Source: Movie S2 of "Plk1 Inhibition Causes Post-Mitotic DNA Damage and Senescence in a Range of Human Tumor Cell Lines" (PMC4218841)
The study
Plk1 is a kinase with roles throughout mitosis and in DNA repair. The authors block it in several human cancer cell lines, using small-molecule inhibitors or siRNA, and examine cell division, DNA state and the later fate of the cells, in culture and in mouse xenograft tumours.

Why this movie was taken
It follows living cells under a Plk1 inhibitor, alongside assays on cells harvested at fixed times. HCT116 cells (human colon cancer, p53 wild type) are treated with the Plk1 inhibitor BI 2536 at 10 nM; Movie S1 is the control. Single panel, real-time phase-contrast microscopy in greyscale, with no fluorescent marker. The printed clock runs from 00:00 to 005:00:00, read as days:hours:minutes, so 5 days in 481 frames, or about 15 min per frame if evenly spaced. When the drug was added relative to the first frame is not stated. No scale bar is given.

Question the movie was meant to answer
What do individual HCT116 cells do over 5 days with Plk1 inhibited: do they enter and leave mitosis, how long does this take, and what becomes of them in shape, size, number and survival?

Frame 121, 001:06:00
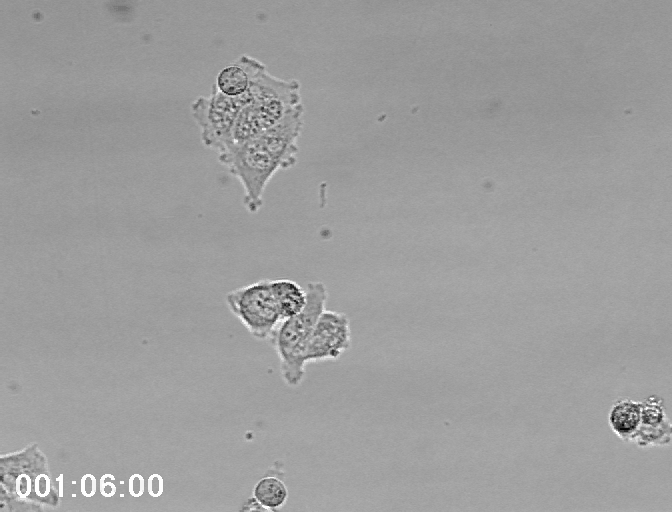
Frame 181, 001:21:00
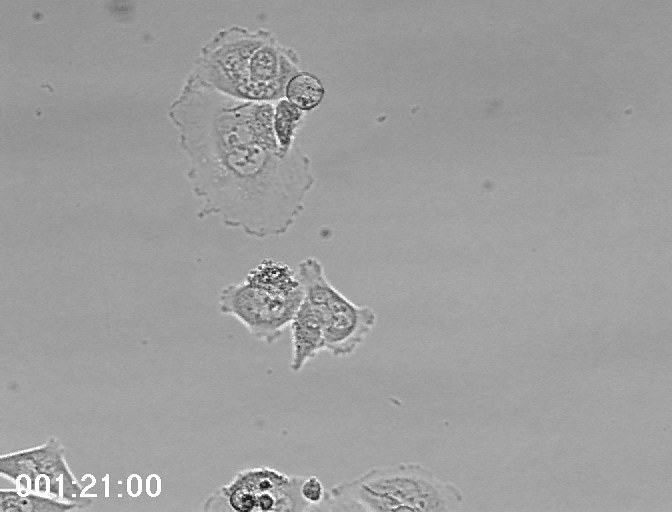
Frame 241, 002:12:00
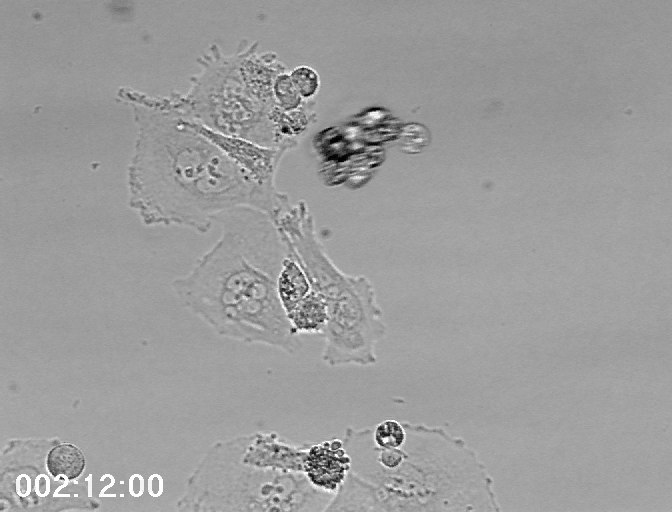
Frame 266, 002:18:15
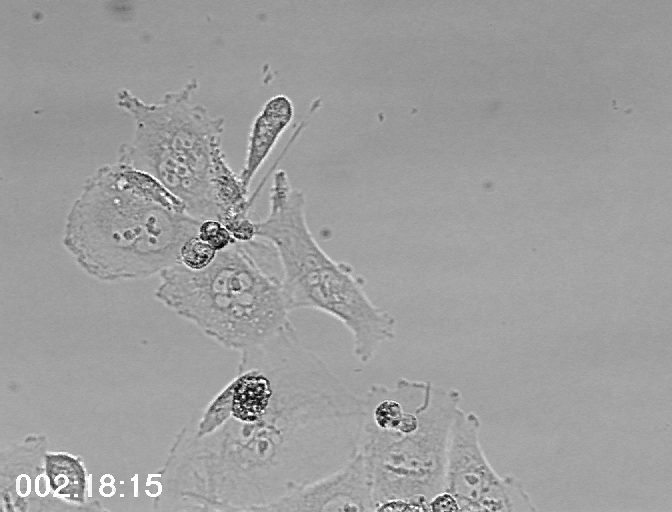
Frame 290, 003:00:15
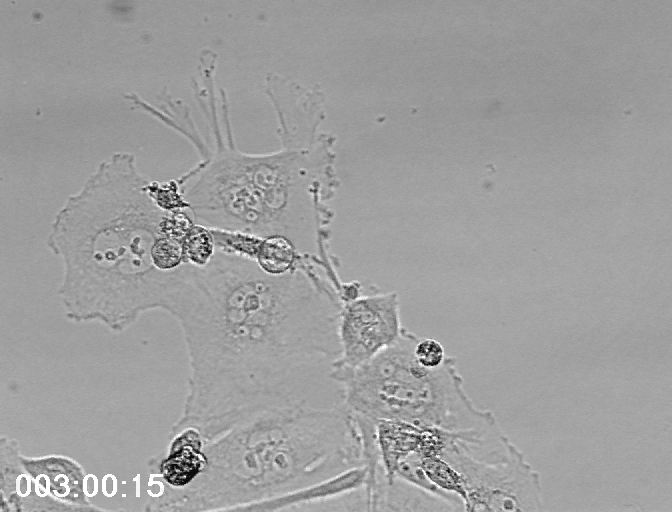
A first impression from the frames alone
The most visibly fragmented nucleus follows one of the shortest mitoses. Seen: this cell rounds at 15:15, pinches in two at 16:45, is one round body by 17:15 and respreads. Followed beside the granular corpse, it appears to become the giant with at least five nuclear lobes. A neighbour rounded for nearly 20 h died instead. Inference: nuclear fragmentation may depend on how chromosomes lie when the furrow starts and regresses (early anaphase with scattered or lagging chromosomes) rather than on how long mitosis lasts. Checkpoint slippage after long arrest would then not be the main route to multinucleation at this dose. Lineage is fairly secure, but this is one cell and the chromosomes are unseen.

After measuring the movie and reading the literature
Brief failed division precedes a petal-shaped nucleus
Under a low dose of a Plk1 blocker, one colon cancer cell spent about an hour and a half in division, pinched almost in two, fused back together and became a giant cell with a petal-like nucleus, but it was not the most broken-up nucleus in the field and four scorable cells are too few to say whether time spent dividing matters.

Cells given a low dose of a Plk1 inhibitor may die in mitosis, slip out without dividing, or begin to divide and fail. The first reader proposed that the most fragmented nucleus came by the third route after one of the shortest mitoses, so fragmentation depends on how a cell exits and not on how long it waits.

What counts against this comes first. The petal nucleus is not the clear winner: it ranks second of four scorable survivors. A neighbour that stayed round for 5 h and then pinched into three lobes probably became a giant with at least eight compartments, and at frame 481 the upper left giant is at least as divided. The central giant, probably from a short refused division, has mainly one large nucleus. Four nuclei, two by probable lineage only, show no simple trend and cannot establish independence from duration.

The event itself is real. The cell rounds at frame 62, is deeply pinched at 68 and is one body at 69. I followed it past the corpse and the later pile of dead cells to frame 481 with no second rounding. Compartments are visible within hours, petals from about frame 238. Untreated cells need only 0.5-0.75 h from rounding to furrow, so this 'short' mitosis was still prolonged. The neighbour that stayed round about 20 h died, as reported.

On the route of exit, 5 of 10 rounding events constricted and respread with onset seen, three as clean pinches, and one more with onset unseen. One died. The other three, all round for 14 h or more, could not be resolved, and these are where slippage would be expected. The caption's 'presumably' slippage does not fit the index cell well, but the movie cannot reject it for the field.

Cause is untested. Phase contrast shows no chromosomes, spindle or envelope; contraction can mimic a furrow; lobe number fell from about seven to four or five; some petals could be vacuoles, a feature the paper itself scores as senescence.

The paper gives no per-cell durations, furrows or lobe counts in what I read; Figure 1C shows lobed nuclei without comment, and Figure S2 is the only figure with this drug in this line. Multilobulated senescent HCT116 cells and nuclear reassembly defects under partial PLK1 inhibition are in print. What remains is one well-tracked example of a known kind.

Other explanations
1. Fragmentation rises with arrest length, the index cell being an exception (about 30%, not excluded). For: G (5 h, at least 8 compartments) and a roughly 14 h cell that seems to respread mottled. Against: lower middle (about 4.5 h) has only 2-3 small extra nuclei.

2. Mitotic slippage with a brief contraction, as the authors presume (about 20% for the index cell; open for the long-arrested cells). For: 3 of 4 cells rounded for 14 h or more are unresolved, and one shows no furrow. Against, index cell: exit within 1.5 h with a deep two-body pinch.

3. Petals arise or reshape in interphase, or are partly vacuoles (about 25% for at least some petals). For: sharp only about 40 h after exit; count falls from about 7 to 4-5; the paper scores vacuolisation as a senescence feature, and Fig S2C shows clear compartments in giant cells. Against: compartments visible by 76-94, some with nucleolus-like dots.

4. Multipolar division of an already polyploid cell (about 15% for the index cell, more likely for three-lobed G). Against, index cell: one simple nucleus from frame 1.

5. Tracking error for the index cell (under 5%): no swap seen across the corpse contact or pile-up.

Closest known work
NEAREST OPENED: PMC10491399 (passages), 2023. Partial PLK1 inhibition with BI 2536 at 5 nM in RPE-1, live H2B and fixed lamin imaging. Nuclear reassembly defects and micronuclei are tied to KIF18A or SKA1 loss and less compact or synchronous anaphase chromosomes; it notes lagging chromosomes and micronucleation with partial inhibition, and more binucleation when PRR14L is silenced. Same: the proposed mechanism. Differs, and against a simple reading: BI 2536 alone could give normal nuclei there; other cell line.

PMC4466638 (opened passages), 2014: HCT116 p21+/+ become enlarged, multinucleated or multilobulated and senescent after four days of Plk1 inhibitors. Same: cell line and end state. Differs: no mitosis-to-nucleus lineage in the passages read.

Abstract only: PMC1853238, anaphase Plk1 inhibition blocks spindle elongation and cytokinesis; PMC2680336, midzone Plk1 and furrow onset; PMC4496220, arrest and slippage with PLK1 and Aurora inhibitors.

LEFT AS NEW: one lineage in HCT116 at 10 nM from a short furrowed mitosis to a petal nucleus, and a small field inventory. No paper with the exact duration-against-lobes comparison turned up, but these were title and abstract searches.

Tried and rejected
Segmentation of the index cell failed in most frames; the dust-spot drift test was uninformative. A correlation of duration with lobe number was dropped: 4 scorable nuclei, 2 lineages only probable, lobe counts unblinded and changing with time. The upper cell that looks like one smooth nucleus at 140-201 could be a long-arrest survivor with an intact nucleus, or an engulfed or overlying cell with a bright crescent, so it was not scored. Bottom-edge cells were not used: cut off by the frame edge and clock.

